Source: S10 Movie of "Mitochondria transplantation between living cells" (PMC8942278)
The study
The authors use FluidFM, a hollow atomic force microscope cantilever connected to a pressure controller, to enter single living cultured cells and extract, inject or transplant organelles.

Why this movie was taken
It is one of several calcium-imaging controls for mitochondrial extraction. The probe is inserted into a cell and negative pressure applied, here with mild disruption of the cell membrane and after EGTA (a calcium chelator; 2 µM in the matching figure) was added to the medium. The cells are U2OS (human osteosarcoma) according to the matching figure; the movie caption does not name them. Panels, left to right: mito-R-GECO1, a calcium sensor in the mitochondrial matrix (brighter when matrix calcium rises); su9-BFP, a mitochondrial matrix marker; merge (sensor red, matrix marker cyan). Magenta arrowheads mark the extraction site. The printed clock runs from 0 to 79.05 s over 171 frames, about 0.47 s apart if evenly spaced. When suction starts is not stated. Scale bar 10 µm.

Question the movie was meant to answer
How, if at all, do the calcium signal and the shape of mitochondria change, near the probe and further away, during extraction with EGTA present?

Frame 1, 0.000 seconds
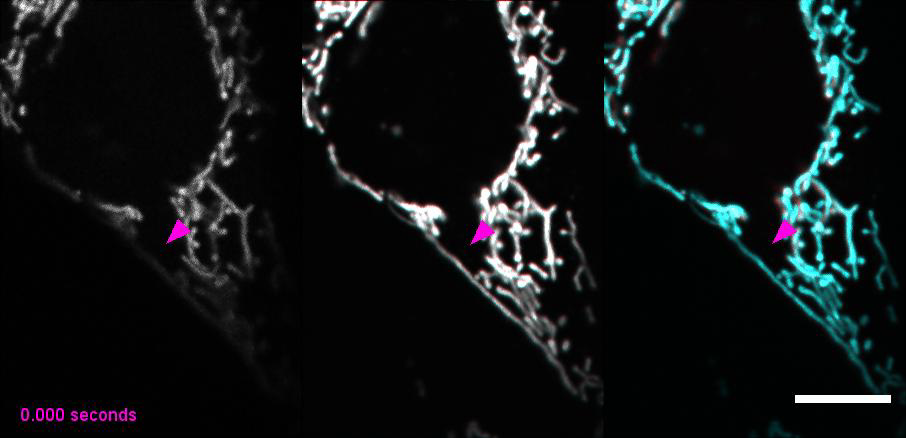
The mitochondria of this cell, probably U2OS, form a network of branched tubules packed around a large organelle-free area, most likely the nucleus. From there they extend along the cell margin, where one long, thin tubule follows the edge, probably on cytoskeletal tracks. Such networks are normally remodelled by fusion, fission and motor transport. Their matrix takes up calcium through the uniporter when cytosolic calcium rises nearby, driven by the inner-membrane potential.

The experiment asks what happens when a probe pulls on this network and mildly disrupts the plasma membrane. Calcium could enter through the breach or come from the ER; EGTA should limit the first source, though at micromolar levels it would bind little if the medium holds millimolar calcium. In other work, high calcium makes mitochondria fragment and round up, while pulling alone can also thin and divide tubules.

At the start, the network looks healthy and at rest. su9-BFP fills continuous tubules, with some short pieces toward the periphery, and mito-R-GECO1 is dim throughout, fitting low matrix calcium. The sensor is weakest in the marginal tubule, but su9-BFP is also fainter there, so thinness or focus may explain it. The extraction site lies between a marginal mitochondrial cluster and the branched network, and neither shows swelling or a local calcium rise.

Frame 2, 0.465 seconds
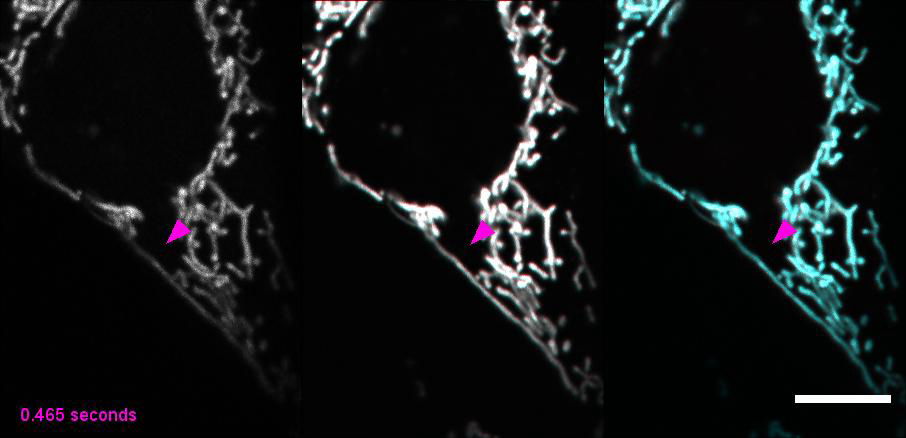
The network is most likely still at rest. The mito-R-GECO1 signal rises in the marginal tubule and the cluster beside the extraction site, but probably not because their matrix took up calcium. The sensor signal also sharpens: the blurred marginal tubule becomes a crisp line, and loops and branches in the network next to the site now match the su9-BFP pattern, which barely changes. A calcium rise would brighten the sensor without redrawing the tubules, so the first sensor image was probably taken in a slightly different focal plane.

This favours focus over thinness or lower calcium as the main reason the marginal tubule looked so dim at the start. It makes this frame a better reference than the first, although two images cannot show that focus has settled. The sensor gains on su9-BFP far from the site as well as near it, which also fits focus better than a leak at the probe. A small calcium rise hidden in the change cannot be excluded. su9-BFP shows no swelling, stretching or breakage, so there is no sign yet that suction is acting on the mitochondria.

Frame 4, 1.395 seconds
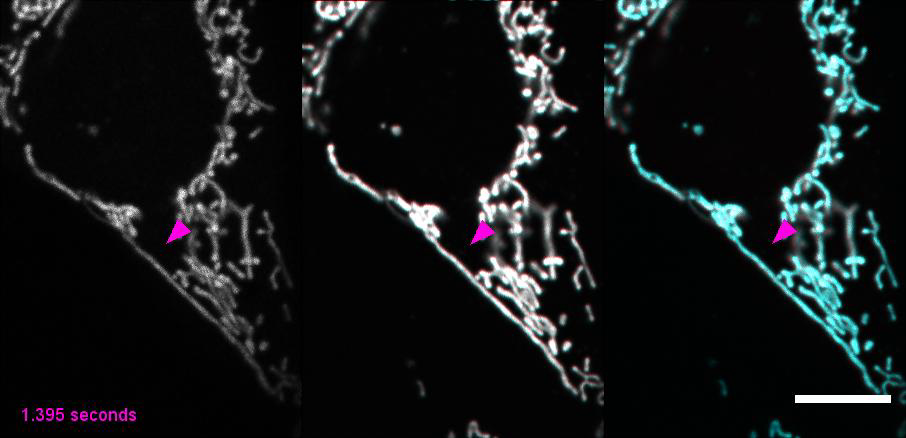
The network is probably still intact and its matrix calcium still low, but the imaged plane now cuts it at a different height. Beside the extraction site, the inner loop and the long tubules behind it dim and blur, mostly by 0.9 s. Their faint outlines stay in place, and no cut ends recoil or round up, so the tubules have probably not broken or been sucked out. mito-R-GECO1 and su9-BFP fade together there and strengthen together in the marginal tubule and thin periphery, which argues against a selective rise in matrix calcium.

Tubules at the far side of the presumed nucleus also blur, while mitochondria in what is probably a neighbouring cell sharpen. That favours a focus shift, probably toward the substrate, over purely local pulling. The probe pressing on the cell could add to it, but suction is not yet evident. Until focus settles, the sensor has to be read against su9-BFP.

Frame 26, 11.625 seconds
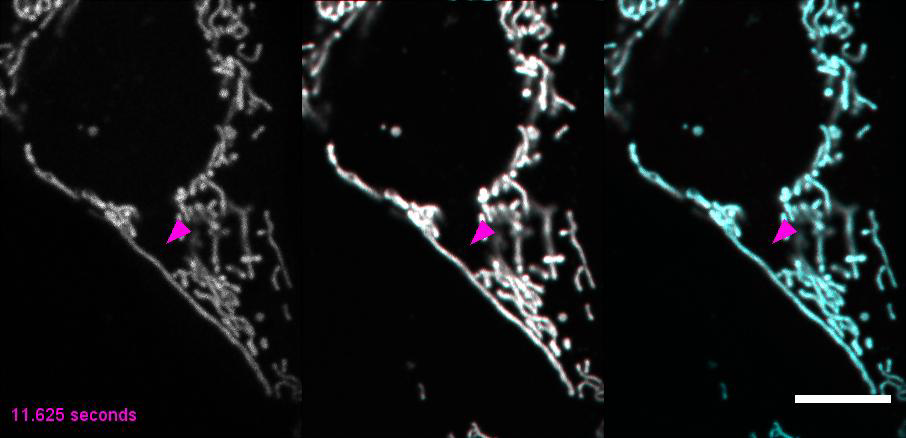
The network stays intact and close to rest for these ten seconds, with no sign that suction has taken hold. mito-R-GECO1 remains dim, both beside the extraction site and far from it, and no rise spreads outward from the site. Matrix calcium has therefore probably not risen detectably. This cannot yet be credited to EGTA, because nothing shows that the membrane has been breached.

The visible changes are small and gradual. The bundle of tubules just below the site loosens into more distinct strands, the marginal tubule bends slightly, and a branched mitochondrion beside the presumed nucleus shifts its arms. Because the branched mitochondrion lies well away from the site, ordinary motor transport and cytoskeletal fluctuation are the likelier cause, although slight probe contact could add to the bending near the site.

The faint tubules behind the site hold their positions without recoiling or fragmenting. This supports an early focus shift that then settled, making this stretch a better baseline than the opening frames.

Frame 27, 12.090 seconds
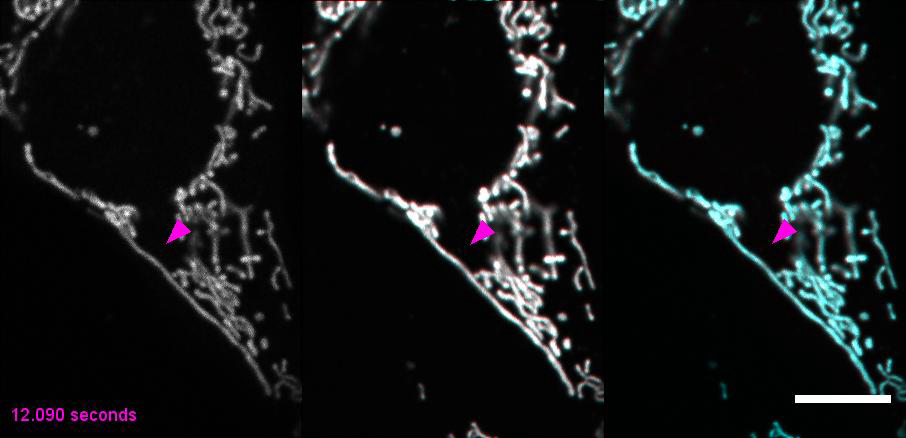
The mitochondrial network is still at rest, and nothing in this half second shows that suction or a membrane breach has reached it. mito-R-GECO1 stays dim relative to su9-BFP, both in the marginal cluster and loop beside the extraction site and in the network around the presumed nucleus, so matrix calcium has not detectably risen. In other cells, matrix calcium can climb within about a second of a large cytosolic rise. Any breach so far would therefore have to be very small, or its calcium buffered or too local to reach the uniporter, but the simplest reading is that none has happened yet.

The marginal tubule stays continuous where it passes the site, and the loop and bundle keep their branches, with no stretching, beading or retraction. The slight differences in sharpness between strands are no larger than flicker between frames. This frame extends the resting baseline but does not yet test EGTA.

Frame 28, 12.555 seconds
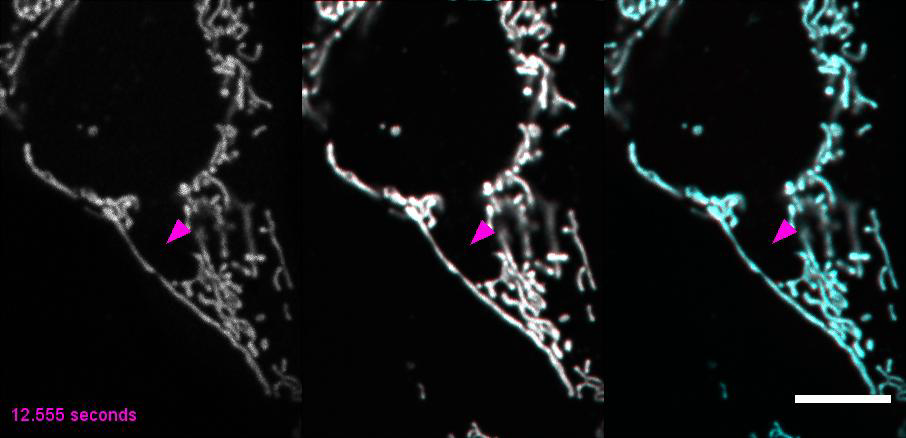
The mitochondria around the extraction site are pushed outward within half a second, most likely because the probe has just entered or indented the cell. The movement is roughly radial. The marginal tubule bows about 0.5–0.8 µm toward the cell edge, the marginal cluster shifts about 0.7 µm away and reshapes, and on the opposite side the loop and the top of the bundle move back from the site. Tubules near the presumed nucleus and in the far periphery barely move, which rules out stage drift or a general focus change. Suction alone should draw tubules inward, so displacement of cytoplasm by the tip fits better.

The marginal tubule stays continuous but looks thinner beside the site, with a small swelling along it, probably from stretching as it is dragged sideways. mito-R-GECO1 remains dim relative to su9-BFP, even in the displaced tubules. Pushing therefore triggers no detectable matrix calcium rise at this time resolution, but the frame does not show whether the membrane is breached.

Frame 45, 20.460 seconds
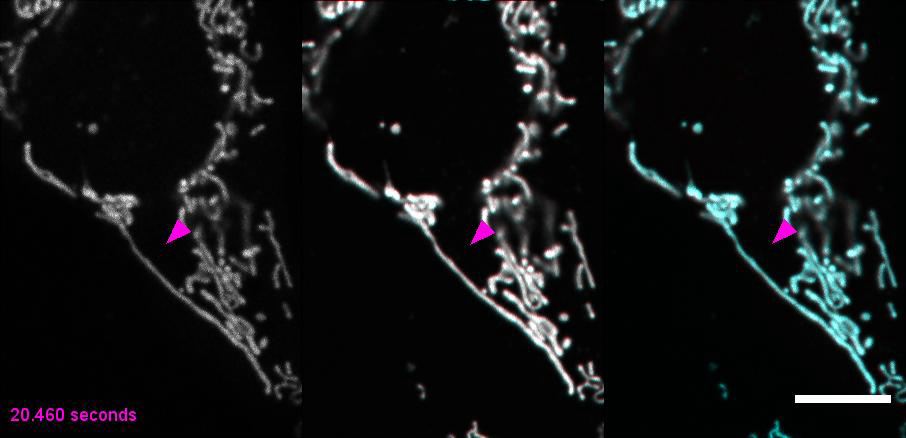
The probe most likely stays in place while the mitochondria settle around it, with no sign yet of suction. The marginal tubule stays unbroken and still bowed outward, although about a quarter to a third of the bow has eased. No tubule moves inward past its starting position, so elastic recovery explains this as well as a weak pull. The small swelling along the tubule disappears within about 4 s, so matrix and membrane probably redistributed after the stretch.

The marginal cluster becomes more compact. From about 17 s, its end away from the probe extends a very thin tubule, about 2 µm in 3 s, over the presumed nucleus. Because it grows steadily and points away from the site, pulling by kinesin along a microtubule is likelier than suction; KIF5B drives such thin tubules in other cells (PMC7478960). Beside it, the faint link to the upper marginal tubule dims from about 18 s. It was as dim in the opening frame, so a thin or defocused neck is likelier than fission.

mito-R-GECO1 stays dim relative to su9-BFP near and far from the site for about eight seconds after the jolt. In the companion recording without EGTA, the sensor began to climb about 2 s after a similar jolt, first beside the probe. This cell therefore differs, but because its breach is not visible, EGTA is only one possible reason.

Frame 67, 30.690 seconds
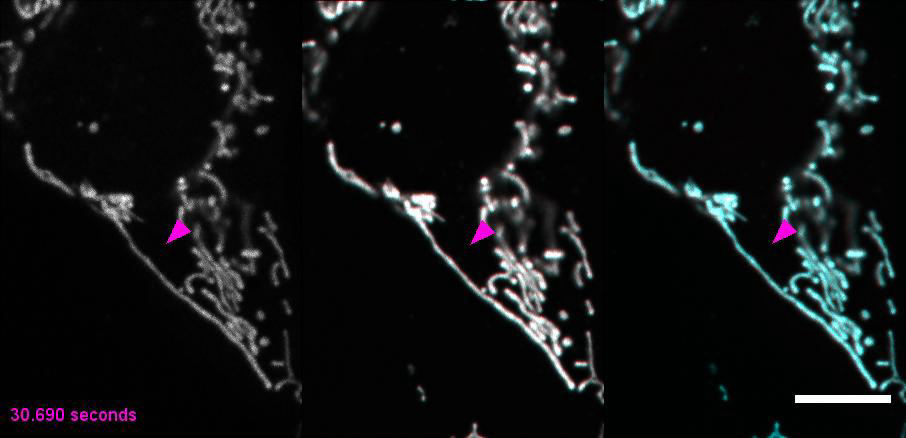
The mitochondria keep remodelling around a probe that has probably not yet begun to pull strongly. The thin tubule over the presumed nucleus reaches about 2.6 µm, then shortens to a stub between about 24.5 and 27.5 s. Over the same seconds a similar tip extends from the branched network across the presumed nucleus and is withdrawn by about 29 s. In the far periphery, a branch grows about 3.5 µm in under 4 s and then draws back slightly. That speed, close to 1 µm/s, suits kinesin, and extension far from the probe makes suction an unlikely cause of this activity.

The marginal cluster flattens and, from about 29 s, sends a short, thin process toward the gap at the extraction site. The outward bow of the marginal tubule has meanwhile eased to about half its size at the jolt. Both could reflect first, weak traction from the probe, but the loop opposite does not move in, so another dynamic tubule and slow elastic recovery are as likely.

mito-R-GECO1 stays dim relative to su9-BFP everywhere, so this remodelling proceeds without a detectable matrix calcium rise.

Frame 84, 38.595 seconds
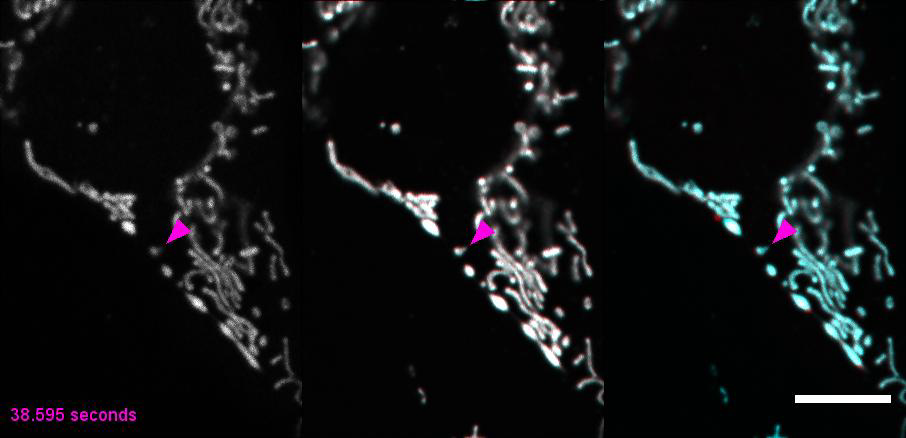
Suction has probably taken hold, and the marginal mitochondrion first moves toward the probe and then pearls. The short cluster process is withdrawn by about 32 s. The marginal tubule, whose bow had been easing slowly, passes its original line at about 34 s and is drawn up to about 0.4–0.5 µm further inward by 36 s, becoming dim beside the site. At 36.7 s it breaks up into spindles there, within a second these are separate beads, and by 38.6 s beading reaches the far end, where the matrix withdraws by about 2 µm and leaves a faint tail. The bead nearest the probe creeps about 0.4 µm inward, points a tail at the site and loses over a quarter of its su9-BFP.

Inward movement before beading fits pulling at one point, with tension spreading along a connected tubule. The nearby loop and bundle stay tubular, arguing against a diffusing signal. mito-R-GECO1 brightens in the beads, as expected from thicker matrix, but is no stronger relative to su9-BFP at their unsaturated edges than in distant tubules, so pearling does not seem to need a matrix calcium rise. The dark gaps are gaps in matrix. In the companion recording of pulled mitochondria, the outer membrane stayed continuous between such beads, so fission is not shown here.

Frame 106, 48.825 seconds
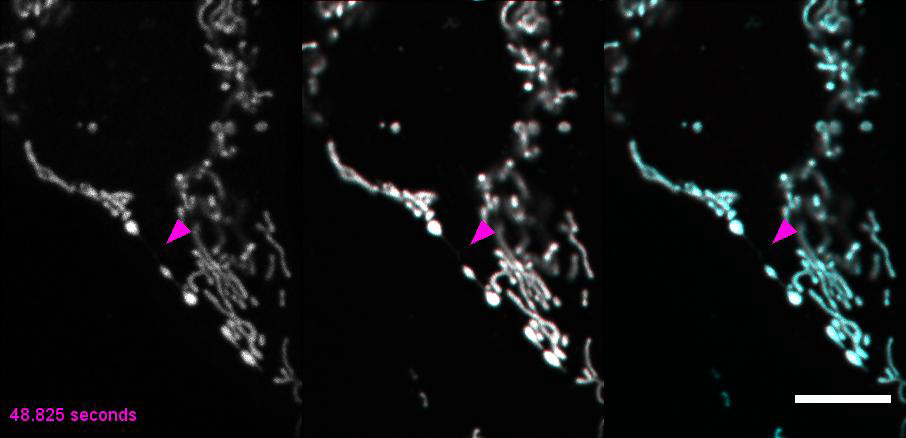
The probe probably aspirates a small piece of matrix, while the rest of the marginal mitochondrion stays pearled and linked under tension. The bead nearest the probe moves about 1 µm toward the tip between 37 and 40 s as it fades, and is gone by 40.5 s. This path fits aspiration better than emptying into its neighbours, though some matrix may have drained. From about 44 s a very thin su9-BFP thread appears beside the extraction site, joining the marginal cluster to the next bead. That bead becomes spindle-shaped along the thread, as if pulled from both ends, and the neck behind it starts to fill from about 47 s.

Matrix collects in the beads within about 2 s, and then their spacing changes little. A faint thread also runs past the last bead, so the emptied far end of the tubule is still there. The neighbouring bundle remains tubular, which keeps the response tied to one strained organelle.

mito-R-GECO1 is bright in the beads, and their centres saturate in both channels. At the unsaturated edge of the bead beside the cluster, however, the sensor is no stronger relative to su9-BFP than in distant tubules, so thickness explains the brightness better than calcium uptake. No rise spreads through the network.

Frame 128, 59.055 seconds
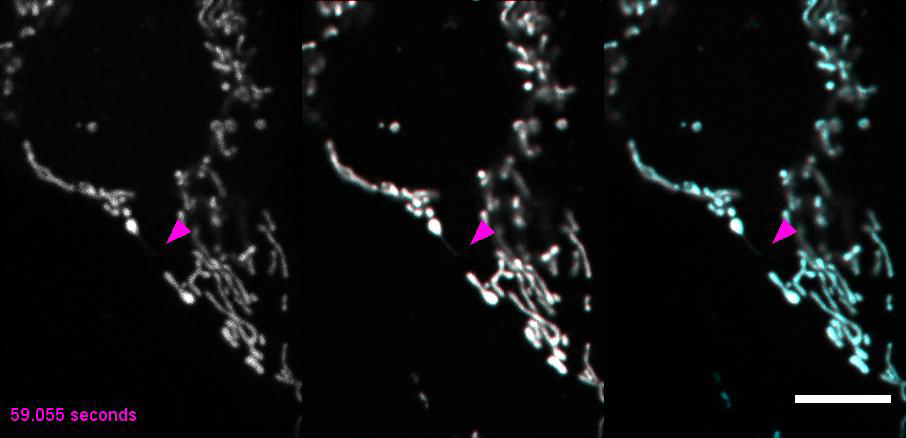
The drawn-out mitochondrion has most likely separated at the extraction site, and tension falls on both sides. The thread reaching the spindle-shaped bead is lost between 49.3 and 49.8 s. The bead's tip rounds up and moves about 0.5 µm away from the site within 1.5 s of the last intact view, then a little further, about 0.8 µm by 59 s. The neck to the larger bead behind refills over about ten seconds, and the far beads become slimmer and more tubular. Matrix probably flows back along the narrow necks once tension falls.

The cluster on the other side keeps its tapered bead and thin su9-BFP thread, which ends near the site through 59 s, probably still attached at or near the probe. The thread brightens about twofold although su9-BFP dims elsewhere, and by about 55 s it bows slightly sideways instead of running straight. It has therefore probably slackened and taken matrix back. Recoil on one side and slack on the other favour mechanical scission, although a DRP1-assisted cut, as in other cells under tensile force (PMC10998583), or an unlabelled membrane link remains possible.

mito-R-GECO1 stays in proportion to su9-BFP at the bead edges as the fragment relaxes. The neighbouring network stays dim, with no calcium wave despite the probable break.

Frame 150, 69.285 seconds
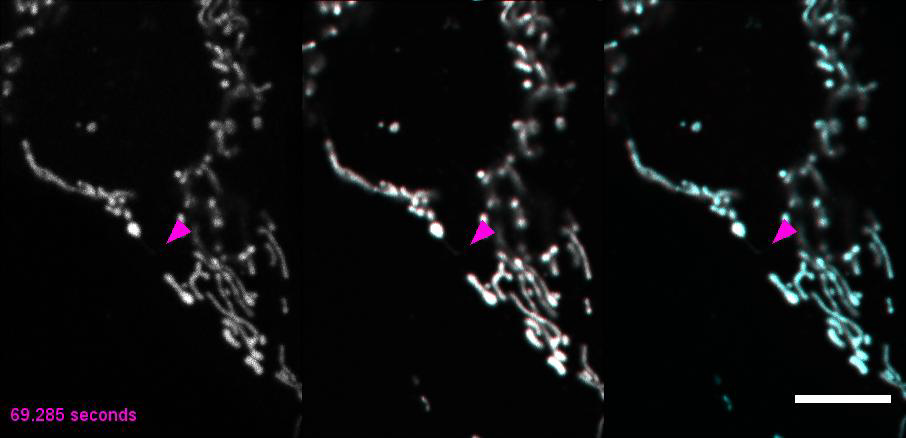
The probable break has not healed, and the fragment beyond it keeps relaxing while the cluster on the other side stays tethered near the site. Over these ten seconds the fragment's large bead slims into a rod joined to its tip by a fully filled neck, as expected if matrix spreads back along the tubule once tension is lost. This recovery takes far longer than the roughly 3 s pearling, and no retraction reopens the gap.

On the tethered side, the tapered bead becomes rounder and creeps about 0.4 µm toward the site. Its thin su9-BFP thread stays slightly curved, and after about 65 s it fades by roughly a third, more than bleaching of su9-BFP over those seconds explains, so matrix is probably draining into the bead. A curved thread is not under strong tension. Shortening of the thread toward its fixed end could therefore move the bead as well as weak residual pull by the probe.

mito-R-GECO1 stays brightest in that bead, whose centre is saturated, but at its edge the sensor is no stronger relative to su9-BFP than in the network, and it shows no rise elsewhere. Neither calcium overload nor fragmentation follows the probable break. In the companion recording without EGTA, the same comparison rose several-fold, so such a rise would have been seen here.

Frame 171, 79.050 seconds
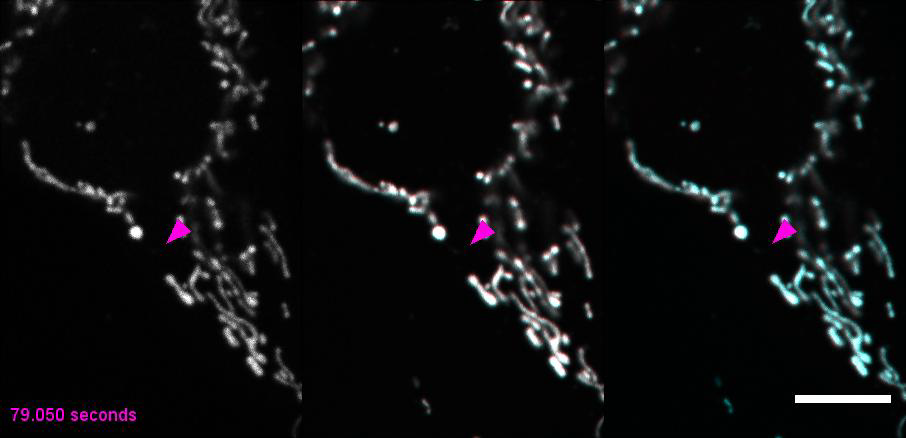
The tethered mitochondrion finishes the movie as a nearly spherical terminal bead on a narrowing neck, while in-focus tubules elsewhere show no comparable pearling. The bead loses its taper by about 74 s and creeps another 0.3–0.4 µm toward the site. Behind it, a small intermediate bead separates visibly from the cluster, whose end opens into a small loop. The su9-BFP thread to the site is now barely detectable. Membrane tension probably rounds the bead as the thread drains and shortens, perhaps with weak residual pull; local osmotic swelling could look similar. Across the site, the separated fragment changes little and does not rejoin. The inner loop opposite has dimmed gradually into blurred spots, which suggests it is leaving focus, so its final shape cannot be judged.

mito-R-GECO1 remains brightest in the bead, but its edge shows no excess of sensor over su9-BFP. The sensor gains slowly on su9-BFP throughout the movie, equally near and far from the site and without a step, as expected if su9-BFP bleaches faster. Overall, with EGTA present, pulling causes pearling and probable separation along one strained mitochondrion without a detectable matrix calcium rise. In the companion recording without EGTA the sensor rose several-fold from the probe outward, which fits EGTA limiting entry; one cell each, with unseen breaches, cannot prove it.

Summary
Mitochondria are matrix-filled tubes whose tension depends on motors, the cytoskeleton and, here, the probe. They can take up calcium through the uniporter when cytosolic calcium rises nearby.

Apart from an early focus shift, the network stayed near rest until about 12 s. At 12.6 s tubules around the site moved outward by 0.5–0.8 µm, probably displaced by the tip, and then eased back. From 17 to 32 s thin tubules extended and retracted, one far from the site at about 1 µm/s, which suggests motor activity. From about 34 s the marginal mitochondrion was drawn inward, probably by suction, and between 36.7 and 38.6 s it pearled. The bead nearest the probe was probably aspirated by 40.5 s. A fine su9-BFP thread still linked beads across the site from about 44 s. That link was lost by 49.8 s; the fragment beyond it recoiled slightly and relaxed into rods, while the thread on the other side slackened, then faded, leaving a round terminal bead at 79 s. Matrix probably moved into beads under tension and spread back after release.

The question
Shape changed locally: the strained mitochondrion pearled (36.7–48.8 s) and probably separated (by 49.8 s), while in-focus neighbouring and distant mitochondria showed no comparable pearling or wholesale rounding.

mito-R-GECO1 showed no detectable rise near the probe or further away. Its ratio to su9-BFP drifted smoothly from about 0.58 to 0.70 at every distance, as expected from faster su9-BFP bleaching. Bead centres saturate in both channels, but the edges of the terminal bead showed no excess of sensor. The opening brightening was probably focus.

In the companion recording without EGTA, the ratio rose about 3.6-fold within half a minute, starting beside the probe about 2 s after a similar jolt. The contrast fits EGTA limiting calcium entry. It does not prove it: each condition is one cell, the breach is not visible, a companion cell without membrane disruption also showed no rise, and 2 µM would buffer little millimolar calcium. The missing network-wide rounding cannot be credited to EGTA either, because most of the network also stayed tubular in the mild disruption without EGTA.

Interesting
1. Pearling reversed on the separated fragment: beads at 48.8 s are rods by 79 s. Pulling outer-membrane-labelled mitochondria in a companion recording left that membrane continuous between matrix beads, so tension may redistribute matrix without committing the tubule to fission. Confidence is fairly high for reversal, moderate for mechanism. Test: pull and release with graded pressure, using unsaturated matrix and outer-membrane markers together.

2. The thread persisted for seconds, was lost within half a second, and the two ends did not visibly rejoin. Recoil on one side and slack on the other suggest real mechanical separation. In other cells tensile force leads to fission involving DRP1 (PMC10998583). Confidence is moderate for separation, low for the cutter. Test: DRP1 imaging and knockout, with photoactivated matrix GFP to check continuity.

3. Calcium and pearling come apart. Here pearling followed inward pulling with no sensor rise; without EGTA the calcium rise preceded pearling near the probe by well over a minute. Pulling is therefore probably the direct trigger in both. Confidence is moderate. Test: apply the same suction with and without uniporter knockout, timing traction, calcium and the first bead.

